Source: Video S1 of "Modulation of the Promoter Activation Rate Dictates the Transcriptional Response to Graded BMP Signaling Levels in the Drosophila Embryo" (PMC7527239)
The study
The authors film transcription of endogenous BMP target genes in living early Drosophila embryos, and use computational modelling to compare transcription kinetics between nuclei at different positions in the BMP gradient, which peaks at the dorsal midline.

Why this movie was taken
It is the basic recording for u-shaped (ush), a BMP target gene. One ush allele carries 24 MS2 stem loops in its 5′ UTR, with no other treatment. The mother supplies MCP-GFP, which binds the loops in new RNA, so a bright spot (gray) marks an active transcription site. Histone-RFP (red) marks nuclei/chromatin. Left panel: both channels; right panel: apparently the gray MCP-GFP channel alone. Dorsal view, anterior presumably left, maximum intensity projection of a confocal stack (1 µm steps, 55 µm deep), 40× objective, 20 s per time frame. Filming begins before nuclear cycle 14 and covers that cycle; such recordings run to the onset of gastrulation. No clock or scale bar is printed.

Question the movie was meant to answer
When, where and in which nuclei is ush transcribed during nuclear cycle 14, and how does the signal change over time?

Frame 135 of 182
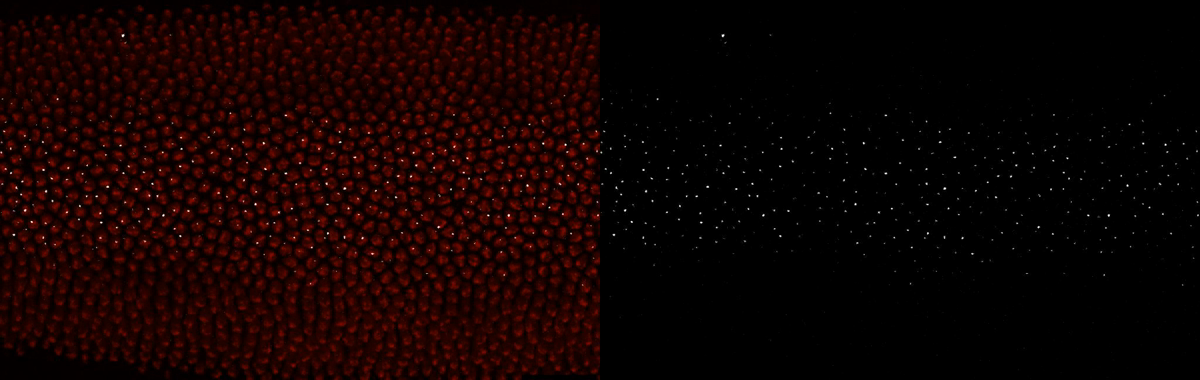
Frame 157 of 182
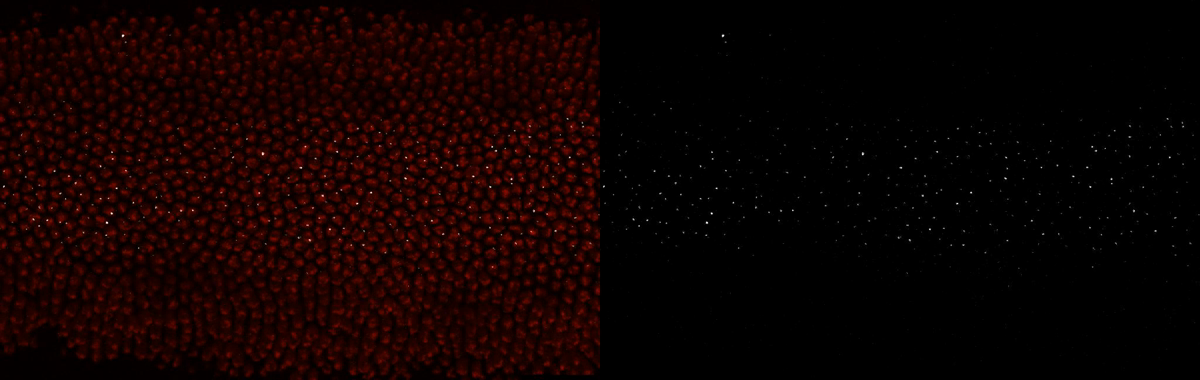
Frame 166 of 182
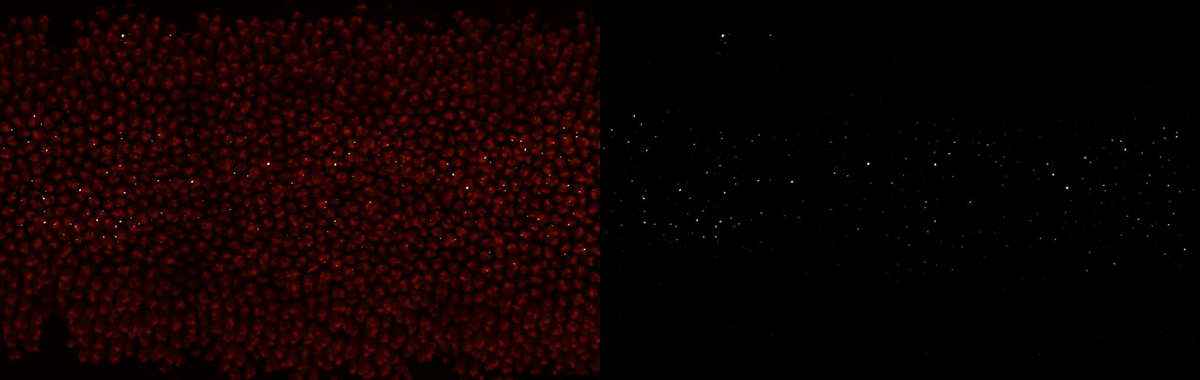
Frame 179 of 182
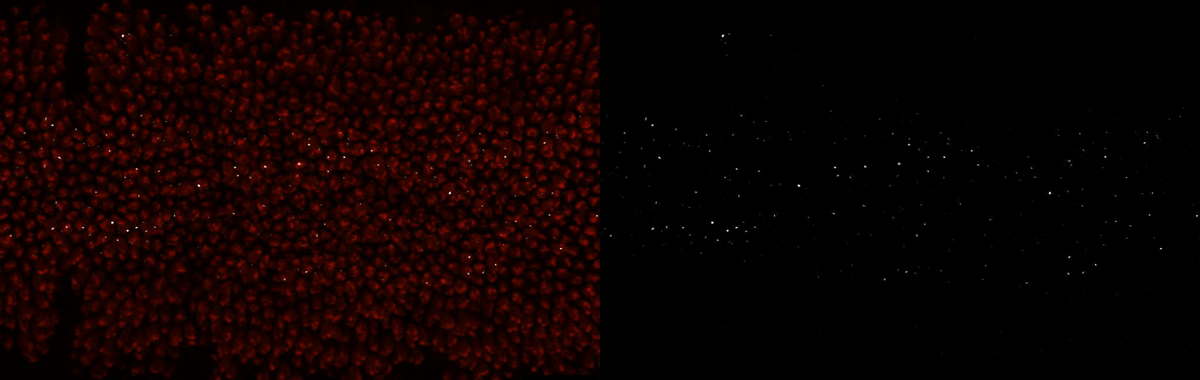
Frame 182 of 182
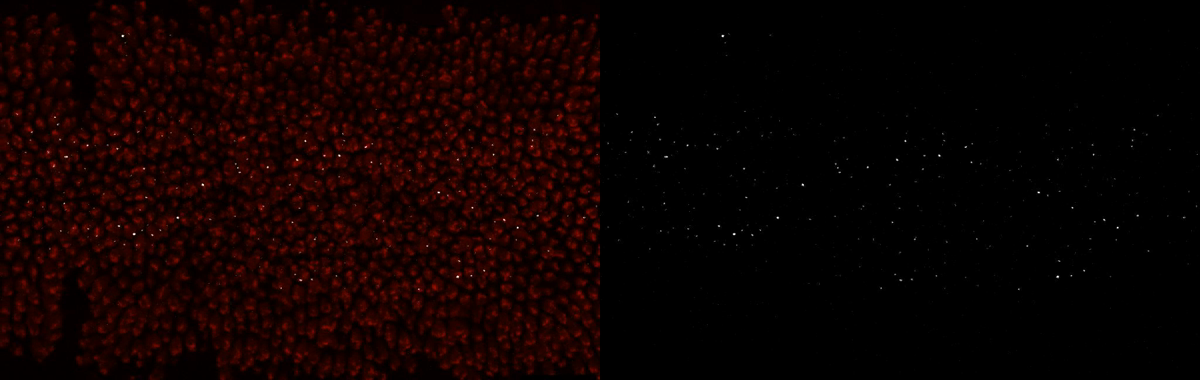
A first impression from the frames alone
Late ush activity shifts from the axis to two flanking ridges. Frames: at peak (135-145) spots fill the axis. By 166-182 spots are sparse on the axis, denser in rows on both sides, and lost again at the outermost edges, with bright late spots on one posterior flank. A simple threshold readout of a gradient peaking at the midline predicts retreat from the edges inward, not a hollow centre. Inference: peak-BMP nuclei may repress ush, lose an activator first or commit to amnioserosa earlier, or may lie deeper and look dim.

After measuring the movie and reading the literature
Gene's midline peak flattens as gastrulation begins
In one fly embryo starting gastrulation, transcription of the BMP target gene ush fell most along the back midline, flattening its peak and leaving a hollow only in the front third, but nuclei that lost the signal were largely those that also dimmed in the chromatin channel, so imaging depth could account for the hollow.

First, what could not be tested: no depth-resolved stacks, no BMP-independent control gene and no replicate wild-type ush embryo were available, so the cause is open.

BMP signalling peaks at the dorsal midline, and ush is switched on earliest and most strongly there. The first reader saw the opposite late on: a sparse axis between two active ridges in the middle and posterior.

I assigned MS2 spots to nuclei and compared rows. The axial peak does disappear. But a significant hollow forms in only 1 of 3 regions, the anterior third: 33% of axis nuclei active against 55% on the flanks in frames 168-182, reversing the earlier bias. In the middle and posterior the profile is flat within error. Following nuclei from frames 130-140 to 166-182, those within 36 px of the midline keep 16-25% of their signal and those at 48-75 px keep 45-50%. Yet nuclei never seen on late are only slightly more common on the axis (26% of 72) than on the flank (19% of 78) and are as common in between (28% of 79).

The causal reading is where the claim weakens. As the cephalic furrow opens, dorsal nuclei crowd and overlap. Axis nuclei lose about a third of their Histone-RFP brightness, flank nuclei 10-20%. Across 229 nuclei, Histone loss predicts late ush signal (rho 0.59); distance from the midline hardly does (0.13). At equal Histone loss, axis and flank are alike, and a track-free test agrees. 

Some measurements go against depth. Histone loss alone would leave 81% of axis nuclei visible, yet 29% are; and no single decline fits axis and flank together. The hnt>ush anterior axis is dim but not hollow. If Histone dimming is itself part of differentiation, correcting for it would hide a real effect. So there is genuine decline, perhaps deeper on the axis. I put the strictly novel anterior case at 20%.

The paper plots the start of this without comment in what I read: in Figure S1G a central peak of about 40 Pol II at 40 min becomes a plateau of 20-25 with a shallow dip at 50 min. Its analysis ends at the cephalic furrow, about frame 160 here. Figures 2, 3, 6 and 7 were not opened. pMad is reported to remain a midline stripe in early gastrulation, so simple loss of BMP input is not favoured; a later loss of dpp from the amnioserosa is known.

The useful next test is raw stacks with depth-corrected intensities in several wild-type embryos, beside a BMP-independent MS2 gene.

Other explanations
1. Earlier transcriptional shut-off in peak-BMP nuclei (repressor, lost activator, amnioserosa commitment). For: steeper tracked decline on the axis (0.16-0.25 retained v 0.45-0.50); no common decline factor fits; Figure S1G flat to slightly dipped at 50 min. Against: no axial deficit at matched Histone retention; never-on fraction hardly axial (26/28/19%); no hollow in 2 of 3 AP regions. About 25-30%; can coexist with depth. No molecular cause was tested.
2. Tissue movement or crowding. For: the lower rows move out from about y 250 to 275. Against as sole cause: per-nucleus fractions were used. About 5-10%; overlapping nuclei may still be miscounted.
3. Bleaching, drift, display change. Against: bright debris stays fixed and visible, loss differs by row. Under 5% for the spatial pattern; display scaling does clip the background.
4. Noise or misplaced midline. Against in the anterior (CI excludes 0 at 3 of 3 thresholds, though one embryo and no correction for three regions); for in the middle and posterior (CIs span 0).

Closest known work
PMC7527239 (source, opened by passages): nearest. Same gene, line and domain; Figure S1G plots loss of the axial peak by 50 min. Left as new: an anterior hollow after the furrow in one embryo, confounded by depth.
PMC11381920 (opened by passages): live Medea-GFP and pnr-MS2; BMP refines to an intense midline peak before gastrulation, pnr stays broad. No late axial loss of ush in the passages read.
PMC5224919 (opened by passages): Drosophila pMad domain stays static in early gastrulation; argues against simple loss of midline BMP. No ush transcription.
PMC4933369 (opened by passages): stage 6 ush in situs; ush narrower in zen mutants. No nascent time course, no hollow in passages read.
PMC12204166 (opened by passages): BMP acts in two phases; during trunk elongation Zen represses dpp, no longer expressed in the amnioserosa. Similar centre-to-flank change, later, for dpp rather than ush.
PMC7982776: seen in search only, not opened.

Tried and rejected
Raw spot heat maps: not normalised for crowding, replaced by per-nucleus fractions. Histone dimming as the full cause: rejected, predicts 0.81 on at the axis, observed 0.29. Middle/posterior hollow: not supported, CIs span zero. MCP-GFP background as depth control: unusable, clipped. hnt as axis control: too sparse, different field. Searches found no report of a late ush axial dip; title/abstract search of open papers only. No further test could be run: all 40 calls were used.

